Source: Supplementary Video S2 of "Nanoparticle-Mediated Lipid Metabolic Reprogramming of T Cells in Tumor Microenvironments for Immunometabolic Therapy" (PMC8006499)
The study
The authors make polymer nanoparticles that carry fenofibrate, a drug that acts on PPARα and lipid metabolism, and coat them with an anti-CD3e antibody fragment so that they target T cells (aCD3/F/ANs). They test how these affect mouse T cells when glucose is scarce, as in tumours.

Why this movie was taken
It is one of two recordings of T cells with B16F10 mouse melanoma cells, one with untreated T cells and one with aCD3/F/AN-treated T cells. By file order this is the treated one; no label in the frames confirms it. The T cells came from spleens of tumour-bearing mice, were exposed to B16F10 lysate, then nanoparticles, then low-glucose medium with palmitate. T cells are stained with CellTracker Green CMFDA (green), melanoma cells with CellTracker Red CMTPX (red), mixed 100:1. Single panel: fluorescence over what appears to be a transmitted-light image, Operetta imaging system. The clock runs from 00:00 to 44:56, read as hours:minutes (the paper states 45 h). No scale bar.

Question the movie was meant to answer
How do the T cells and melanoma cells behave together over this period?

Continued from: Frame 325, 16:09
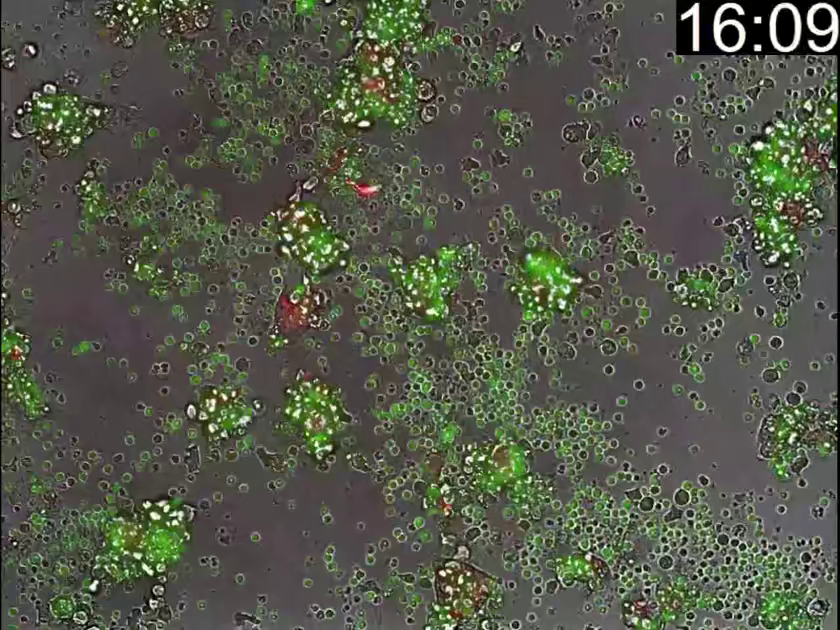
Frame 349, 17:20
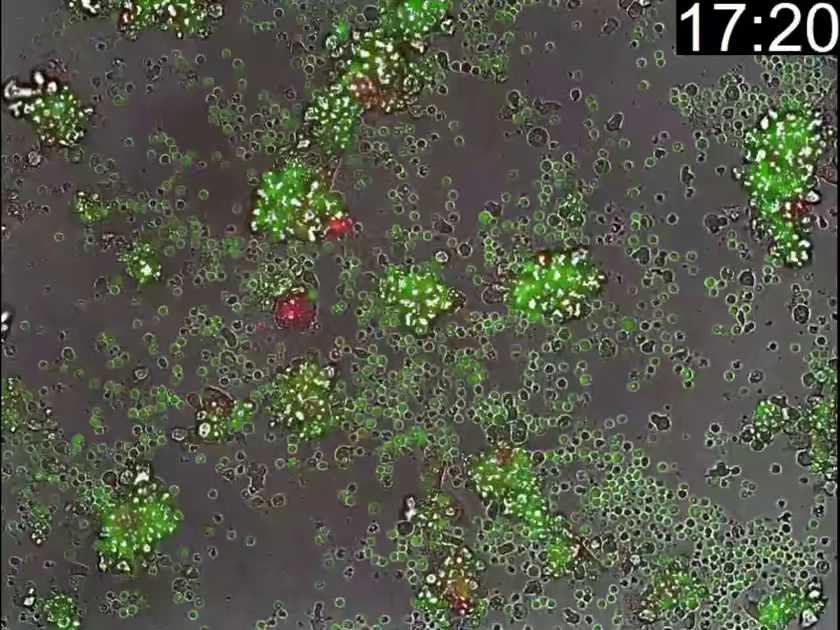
T cells are packing into larger aggregates, while most of the melanoma cells they touch still change shape and keep CMTPX. The bright crescent cell reaches the central-left cluster by 16:21 and stays at its edge for an hour, becoming shorter and rounder by 17:20. This is a longer contact than its earlier brush with T cells, still without overt dye loss. The cluster itself becomes much larger and denser between 17:09 and 17:20; that is too fast for proliferation, so recruitment, compaction or merging with neighbours must explain it.

The angular melanoma cell below draws in by 16:33 with T cells over it, then is round, CMTPX-bright and more exposed at 17:20. Reduced adhesion, mitotic rounding or early injury are all possible.

The T cell cluster right of centre also enlarges, with CMTPX at its margin from 16:33, and the lower-central cluster lengthens into a band. The suspected kill at lower right continues to dwindle: its CMTPX remnants shrink and fade to faint grains among T cells by 17:20. Condensation followed by steady fading over four hours fits apoptosis and clearance or scattering of the remains, although T cell cover could still hide part of the cell.

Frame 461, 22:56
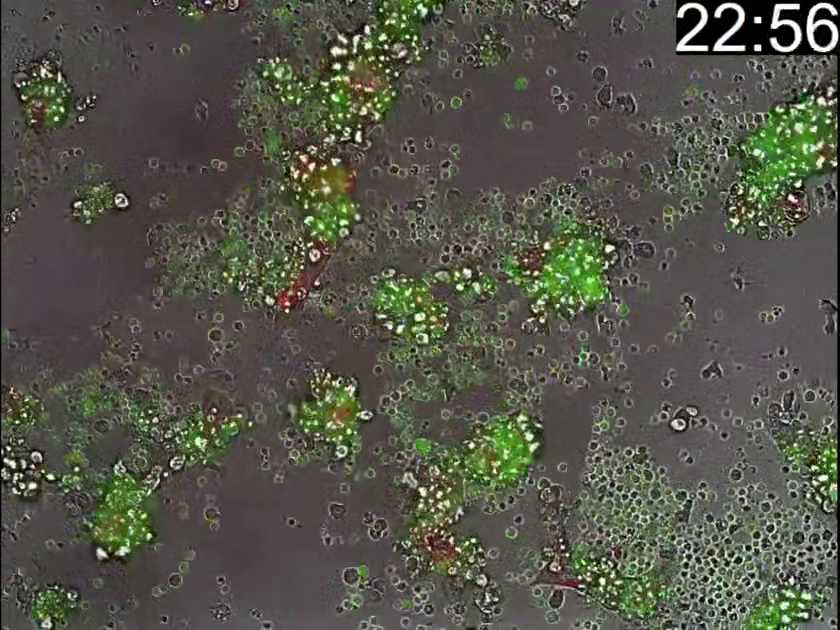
T cells are now enclosing melanoma cells more completely, yet those cells keep CMTPX and can still re-spread. The crescent cell at the edge of the central-left cluster is drawn in or covered by about 18:20 to 19:09, and diffuse CMTPX persists within that cluster through 22:56, so hours of contact have not caused evident dye loss.

The round melanoma cell below turns irregular by 18:20, gains T cells around 20:08 to 21:56, then by 22:56 extends a process toward that cluster. This favours reversible rounding over lethal injury; no division is clear. At the edge of the upper-right mass, in contrast, a melanoma cell is a smooth sphere by 18:20 and has concentric inner rings by 20:08 to 21:08, staying so at 22:56. A large vacuole, swelling injury or one cell inside another could look like this. A thin CMTPX-positive process also appears near the lower-right T cells, so at least one melanoma cell there is spread.

The lower-central T cell band loosens and separates around 20:08, then reconnects and compacts by 22:56. Free T cells gather into patches with wider gaps between them, while their CMFDA fades further; bleaching, dye loss or dilution by division could contribute.

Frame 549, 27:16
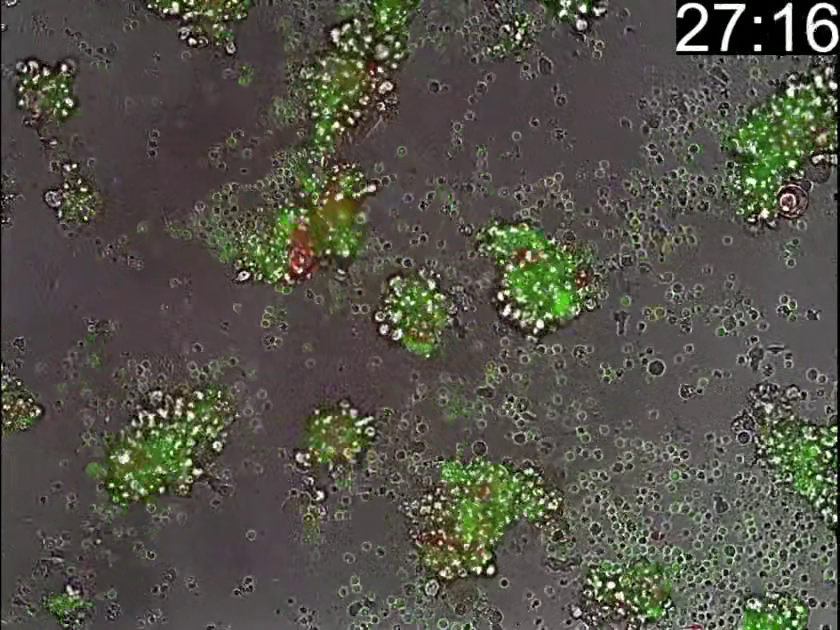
T cell aggregates are now rounding up into compact, spheroid-like masses and drawing nearby melanoma cells in with them. The two lower-central lobes fuse by about 25:04, the lower-left cluster absorbs its trailing arm between 26:28 and 27:16, and the cluster right of centre takes in a neighbouring group. Strong cell–cell adhesion and pulling by motile T cells could drive this; CMTPX patches persist inside, so enclosure still does not mean overt dye loss.

The melanoma cell below the central-left cluster extends a long tail at 23:43, then is shortened and held against the cluster by 25:04, still CMTPX-bright at 27:16. Its own contraction or T cell traction could explain this. At the upper-right mass, the ringed sphere persists and becomes slightly larger, with a bright core inside a clear outline. So many hours of rounding make ordinary mitosis unlikely and a swollen, vacuolated or cell-in-cell state more plausible, but killing remains unproven.

Meanwhile, the tightly packed sheet of free T cells at lower right loosens, so mere crowding is not stable adhesion.

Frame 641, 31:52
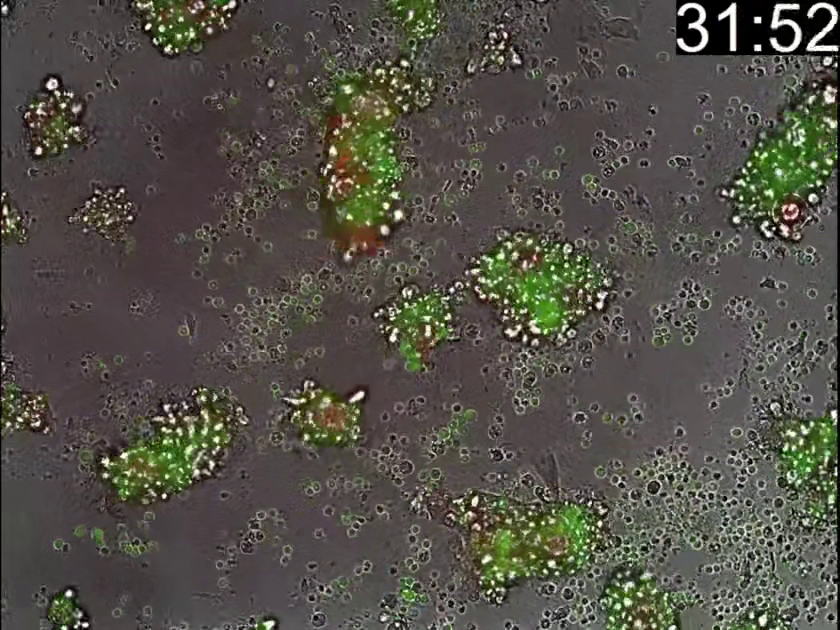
T cell aggregates are still contracting into thick, tumour-containing masses. The uppermost and central-left clusters, joined by a narrow bridge at 27:16, shorten it progressively and form one continuous column by 31:52, while the loose T cells flanking the lower cluster are drawn in or disperse. The melanoma cell held at that cluster's edge is round at 28:04 and hard to distinguish by 29:34. CMTPX along the column's side and at its tip persists; the blurred tip suggests some tumour cells lie outside the focal plane in a three-dimensional mass.

Shape remains dynamic: the lower-central aggregate rounds by 28:52, then lengthens sideways, and the one right of centre extends a T cell arm at 30:16 that is largely retracted by 31:04. Pulling by motile T cells, melanoma movement or both could explain this.

The ringed sphere at upper right is unchanged in size through 31:52, with its bright core and clear outer membrane intact and CMTPX present. It has neither burst, divided nor re-spread, so it is probably a stalled, damaged cell or a cell-in-cell structure rather than a mitosis. Killing is still unproven.

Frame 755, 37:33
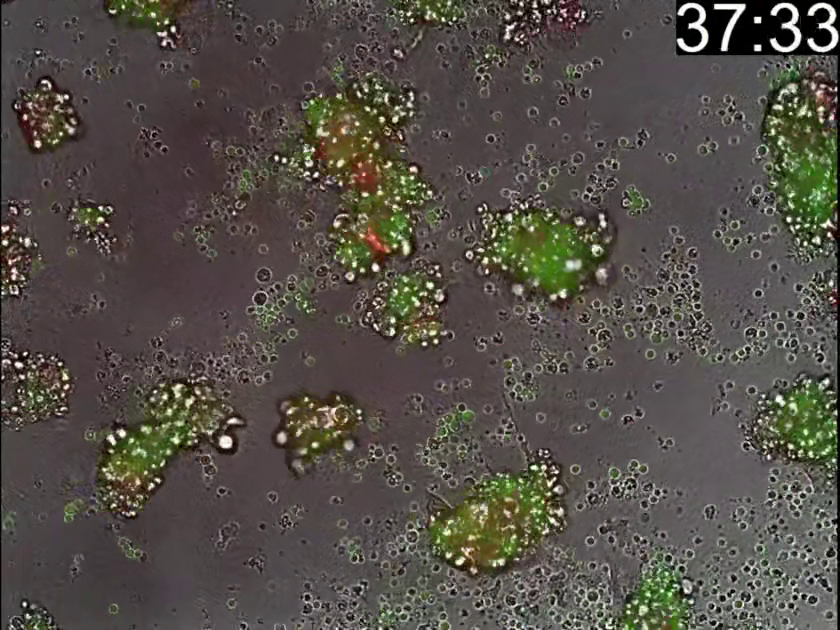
The aggregates now behave like soft, mobile tissue, because the cells inside keep rearranging while adhesion holds the mass together. The central column tilts and stretches toward the small cluster below by 33:45, narrows at its waist by 36:39, then swells into a lower lobe almost touching that cluster. A melanoma cell at its lower end sharpens from the earlier blur by 32:52 and is a CMTPX-bright bar from about 34:40 to 37:33, so it is probably elongated and has kept its dye despite prolonged T cell contact.

The lower-central aggregate exposes CMTPX-positive cells at its left side around 34:40 to 35:39. A broad, spread cell beyond its right side lies against it by 36:39 and is no longer distinct at 37:33, when the mass is a smooth oval. Tumour cell retraction, T cell traction or both could explain this.

The upper-right ringed sphere stays intact to 34:40, then is lost from view as the mass shifts. Inside the upper-left cluster, CMTPX-channel signal strengthens and reaches bodies no bigger than T cells. T cells could have taken up tumour material, or dying cells could autofluoresce; fading CMFDA and a drifting display also make the signal more obvious. From here it no longer marks only melanoma cells. Killing remains unproven.

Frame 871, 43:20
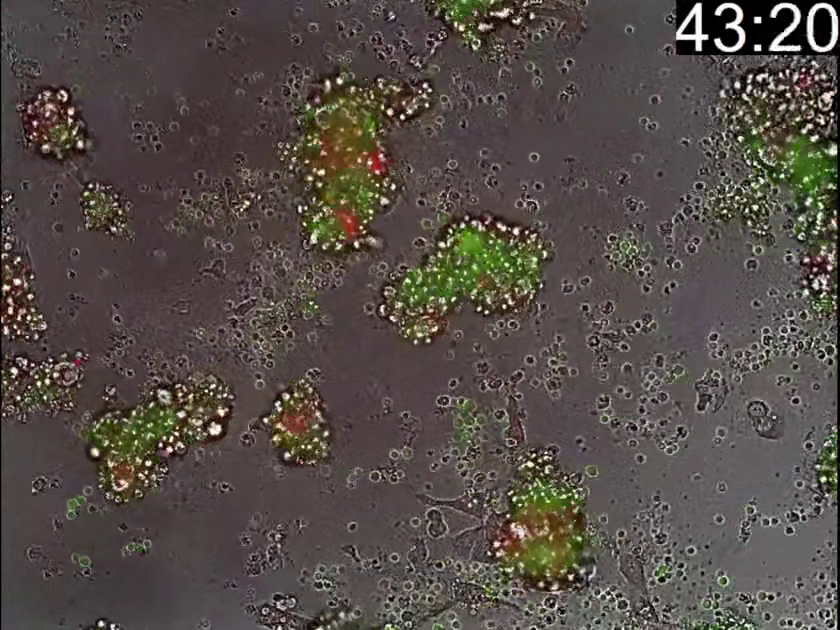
T cell aggregates are still merging selectively, while spread cells emerge around them. The small cluster that almost touched the central column does not join it. They separate by 38:26, and the cluster right of centre turns and moves toward the small one instead; they fuse between 40:26 and 41:26 and stay joined. Chance contact followed by adhesion suffices, though chemokine attraction is possible. The column loses its waist and becomes compact, while its bar-shaped cell remains CMTPX-bright and another CMTPX patch reaches its right edge by 41:26. This shows that tumour material stays in the mass, not that it is alive: the dye binds cell components and a condensed dead cell may keep it. CMTPX-channel signal also continues to spread among T cell-sized bodies in several clusters.

By 42:26, branched, flattened cells are exposed beside the lower-central aggregate, some with faint CMTPX, and large flat cells appear at lower right. These are probably surviving melanoma cells, because melanoma cells in the companion recording are flat and have lost visible CMTPX within hours, before division could dilute it. Spleen-derived adherent cells remain possible for unstained ones. Meanwhile, the upper-right mass loosens and sheds a T cell group. T cells thus hold some tumour cells in aggregates, but killing remains unproven.

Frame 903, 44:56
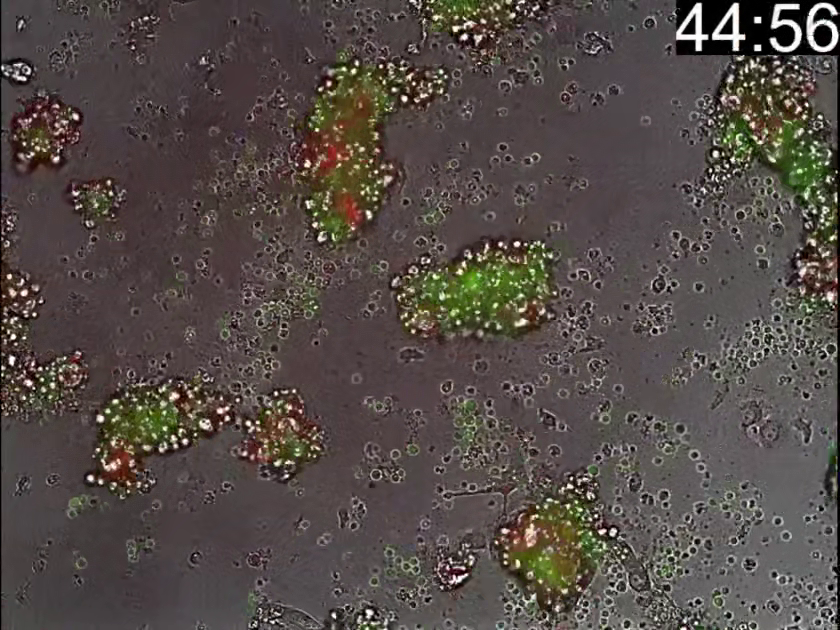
T cell aggregates are still rounding up as the movie ends, with tumour material inside them and only a few flat cells outside. The recently fused mass right of the central column fills its notch and becomes a smooth oblong, as expected if cell–cell adhesion and contraction minimise exposed surface. The upper-right mass tightens again, so its loosening was reversible. The small tumour-containing cluster at lower left moves toward its larger neighbour until they almost touch by 44:38, without clear fusion.

The column's bar-shaped cell keeps CMTPX, but it is condensed and enclosed, so its survival is uncertain. Beside the lower-central aggregate, the branched cells retract or become partly hidden, and a compact body with some CMTPX appears between 44:38 and 44:56. It could be a rounded melanoma cell, an arriving fragment or a dying cell. Other flat cells remain spread and are the best candidates for living melanoma.

Over 45 hours, T cells gather, merge and enclose many melanoma cells, and no tumour cell sheet grows out. In the companion recording, T cells build much thinner clusters and spread melanoma cells almost cover the dish by the end. That contrast supports containment here, although the companion field began with about twice as many melanoma cells. Death still needs its own marker.

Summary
T cells, starting in great excess and mostly dispersed at 00:00, find melanoma cells, stick to them and to one another, and build multicellular aggregates. Clusters form within 00:23 to 00:41, too fast for division, and reach late targets by about 02:22. Adhesion, probably LFA-1 with ICAM-1, which clusters activated T cells in mouse melanoma [PMC6143661], and possibly antigen recognition or CCL3/CCL4 signalling [PMC7669268] could drive this. Clusters without a visible melanoma cell show that a tumour target is not required.

Until about 16:00 the assemblies are fluid: whole clusters travel and merge (03:46), split (06:46), leave one target and engage another (07:10 to 09:28) or loosen and recompact (09:46 to 13:09). Later they consolidate into a column (31:52), a fused oblong mass (41:26 to 44:56) and rounded bodies. Melanoma cells respond by crawling (02:34 to 06:16), rounding and re-spreading (13:09 to 22:56), or staying a ringed sphere for many hours (20:08 to 34:40), and many are enclosed. No melanoma sheet grows out. Free T cells lose most visible CMFDA early, as they do in the companion recording, so that fading is not specific to this arm.

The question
The movie answers largely for behaviour and only partly for killing. T cells and melanoma cells come together in growing, rearranging mixed aggregates: separate at 00:00, clustered at 04:05, larger at 22:56 and compact at 44:56. In the companion recording, by file order the untreated arm, T cells stay as thin sheets and small clusters, while spread melanoma cells grow until they almost cover the dish. The contrast supports stronger clustering and containment of melanoma here. It does not prove either: there is one field per arm, the companion began with about 52 against 24 stained melanoma cells, many already spread, and no frame states the treatment.

Individual killing is not shown. The best candidate is a lower-right melanoma cell that condensed and then faded to faint grains between 13:09 and 17:20; an earlier suspect at 02:34 regained its dye by 03:05 to 04:05. CMTPX cannot settle viability. Intact, spreading melanoma cells in the companion lose it from view within hours, whereas condensed, enclosed cells here keep it. A death marker and replicate fields are needed.

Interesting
Aggregates coarsen like soft droplets, merging and rounding (25:04 to 31:52; 40:26 to 44:56). Adhesion and contractility may create T cell-rich spheroids that prevent melanoma spreading, concentrate attack or shelter tumour cells. B16F10 cells often survive single T cell contacts, and repeated sublethal hits add up when T cells are dense [PMC8410835], so crowding could matter. Coarsening is well supported; its cause and effect are not. Test with LFA-1 blockade, myosin inhibition, tumour-free cultures, drug-free coated particles and Fab-only particles, which could reveal CD3 bridging.

CMTPX-channel signal spreads late. After about 31:52 it reaches T cell-sized bodies in several clusters, and its area rises several-fold by 44:56 although no dye was added. Uptake of tumour material by T cells, autofluorescence of dying cells, fading CMFDA or display drift could each contribute; the companion shows no such rise. My confidence in a biological cause is moderate to low. Test with raw channel data, unstained melanoma and a genetically labelled tumour line.

Flat, weakly stained cells emerge at 42:26 and look like the companion's growing melanoma cells. A few tumour cells may therefore escape the aggregates and regrow; their identity is likely, their escape speculative. Test with nuclear-labelled melanoma, caspase-3 and calcium reporters, and antigen-mismatched targets.

